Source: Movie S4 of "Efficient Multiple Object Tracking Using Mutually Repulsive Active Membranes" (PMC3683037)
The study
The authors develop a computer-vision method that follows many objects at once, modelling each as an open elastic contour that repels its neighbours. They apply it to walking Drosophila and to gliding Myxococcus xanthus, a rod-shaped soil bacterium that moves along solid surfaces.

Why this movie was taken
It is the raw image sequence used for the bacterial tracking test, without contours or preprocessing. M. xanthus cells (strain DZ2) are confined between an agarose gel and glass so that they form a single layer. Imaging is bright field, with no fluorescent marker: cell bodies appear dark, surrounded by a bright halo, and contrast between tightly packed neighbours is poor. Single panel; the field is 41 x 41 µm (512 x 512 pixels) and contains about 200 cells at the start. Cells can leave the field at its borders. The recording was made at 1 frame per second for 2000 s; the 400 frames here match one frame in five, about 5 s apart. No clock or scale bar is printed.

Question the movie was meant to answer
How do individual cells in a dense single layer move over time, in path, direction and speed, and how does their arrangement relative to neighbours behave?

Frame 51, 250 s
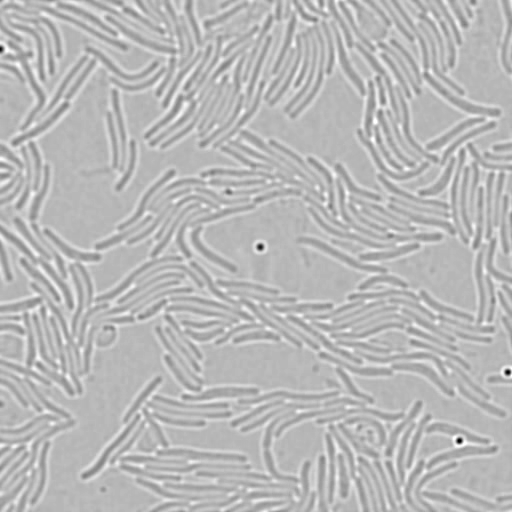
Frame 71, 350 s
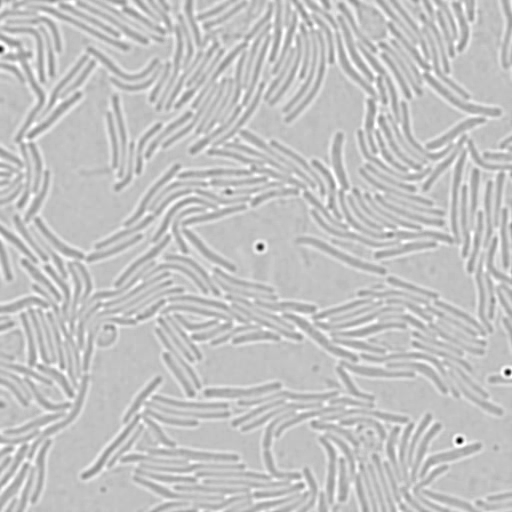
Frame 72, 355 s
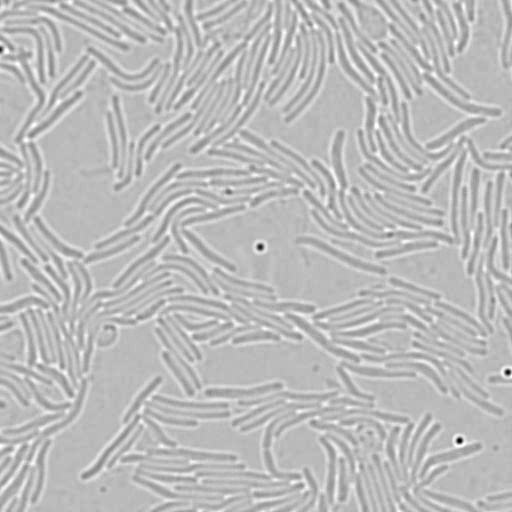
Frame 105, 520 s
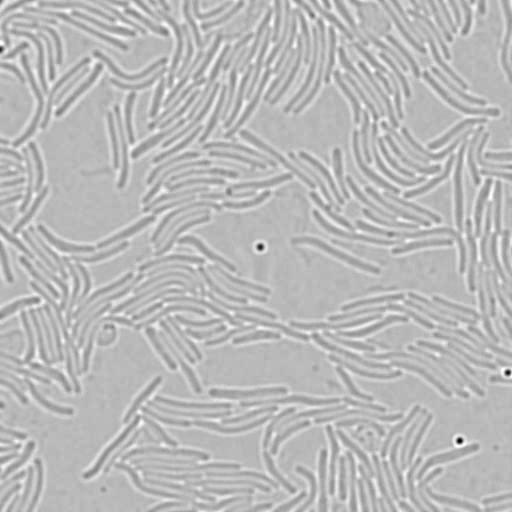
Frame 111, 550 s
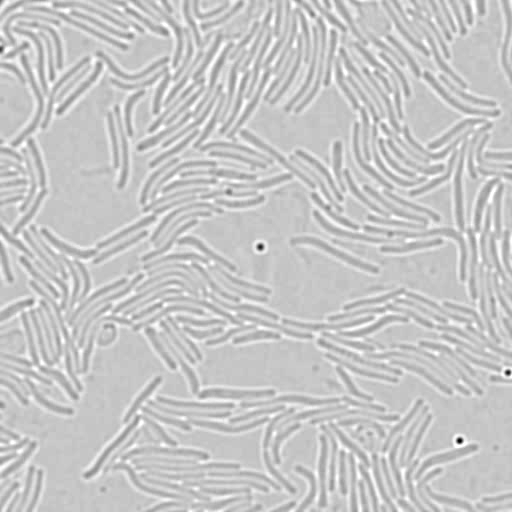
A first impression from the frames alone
Different rods push into the gap to nearly the same limit, then back out. Seen: the advanced projecting cell (about 225-340 s), its longer neighbour (about 520-570 s), a rod beside them (about 1140 s) and the next rod (about 1310-1355 s) each put their front within roughly 1 µm of the same place, by eye on the contact sheets. Each then withdrew without turning round, although open surface lay ahead. The notes treat these as separate possible reversals and do not compare the turning points. Inference: loss of side contact at the front may trigger reversal, or something local (a surface patch, a liquid-film edge or the nearby streak) may stop cells. Contact is reported to alter reversal frequency, but a fixed turning place here would be a spatial cue rather than a clock.

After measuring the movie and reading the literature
Rods repeatedly stop at one gap edge
At one edge of an empty patch, four of four gliding Myxococcus rods that slid past a stationary cell stopped within about 0.7 micrometres of one another and backed out, but at another patch a rod crossed about 5 micrometres of open ground, so this is no general barrier.

The cause of this pattern cannot be tested here: there is one recording, no mutant, no view of trails or film, and no valid count of turning points at other edges. The pattern itself is real.

On the left a near-immobile rod, A, projects into an empty patch. Over 23 minutes four of four rods that slid past its free end along one narrow strip stopped within about 0.7 µm of one another and backed out. Their furthest tips were at y=191, 188-189, 186 and 182-183. Rows y=194-204 in that strip stayed empty in all 400 frames. Drift is negligible and no frames repeat. The tips waited 35-140 s near the limit, which looks like stalling before reversal.

Several measurements count against a contact-loss trigger. Two more rods, D and G, turned back while a neighbour still reached further out. Overshoot past A's end is tighter than absolute position, SD 2.1 against 3.8 pixels, but with four rods the difference is not significant (P=0.18). At the lower left, one rod or a tight pair left its group, spanned about 5 µm without support and joined the opposite group. A fixed unsupported length is therefore no general rule.

Coincidence is not excluded. Overshoots this similar have P=0.001-0.005 under memoryless runs, but the site was picked because it looked tight, and a regular clock was not tested.

The wider field suggests a bias, not a wall. Cells move about ten lengths, yet the large voids persist: 86% of the outermost 0.4 µm of initial void was later covered, 3% at 1.6-2.0 µm and none of 1928 pixels beyond 2.0 µm. From 800 s, however, 4.8% of such deep ground was entered, in two of seven deep patches, one only by 14 pixels at the field margin. My best reading, about 50%, is the known preference for used ground; a local surface feature and coincidence each keep about 20%.

The paper's Figure 6a shows trajectories in bands around mostly blank voids, with a trace across the lower-left gap; the passages read do not discuss turning places. Figures 4 and 5 and Movie S3 add nothing further. The nearest work, PMC4881031, already reports trail confinement and occasional pioneers in a similar interface. What remains new is the repeated stop of four rods at one edge.

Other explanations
1. Local surface feature or thin-film edge at this spot (about 20%). For: 4 of 4 stops within 0.7 µm; D and G turned nearby; rods cross elsewhere, which makes this place unusual. Against: successive limits recede (191, 188-189, 186, 182-183); nothing visible there.
2. Loss of side contact or a fixed unsupported length triggers reversal (about 10%). For: overshoots past A 1.5-1.9 µm. Against: D and G reversed with a neighbour further out; waits of 35-140 s; one rod or pair advanced with about 5 µm unsupported; advantage over a fixed place not significant (P=0.18).
3. Coincidence of timed reversals at a site noticed because it looked tight (about 20%). For: n=4, post hoc; about 7 min between reversals in the paper's selected cell; a regular clock is not tested. Against: P=0.001-0.005 versus memoryless runs.
4. Drift or repeated frames: excluded.

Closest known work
Nearest: PMC4881031 (opened in passages). Between solid medium and coverslip, M. xanthus is highly confined to stable trails, retraces identical paths and often turns onto trails instead of crossing virgin ground; furrows and matrix are proposed as guides; pioneering cells do enter fresh ground. Same kind of geometry, confinement and exceptions. Left as new: only the local measurement that four rods in turn stop within 0.7 µm at one edge.
PMC4928896 (opened): pilus-driven movement needs neighbours' matrix; expects edge cells to move less; population model.
PMC8651087 (opened): sustained contacts suppress reversals in TraAB overproducers; relevant to the contact rival.
PMC2230681 (opened): swarm model with trail following and a contact-independent clock.
PMC4880591 (opened): review of trails, contact-dependent movement, reversals.
PMC10803039 (opened): model of reversal responding to stiffness and contact.

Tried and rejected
Automatic count of tip excursions along all void borders: rejected, because the border was defined by the deepest visits so shortfalls sit near zero by construction, and beads, streak and sideways passages counted as visits. A universal limit of about 2 µm: rejected after the crossing in a check and the later-start counts in checks. Fixed unsupported length: rejected as a general rule for the same reason. Visible boundary in brightness or texture: none found, but a faint furrow or film could be invisible. Raw maxima y=200-204, and 192 for E at frame 242, were other cells entering the search box. A's end after frame 300 in a check used a box that A leaves; a check follows A's axis instead.

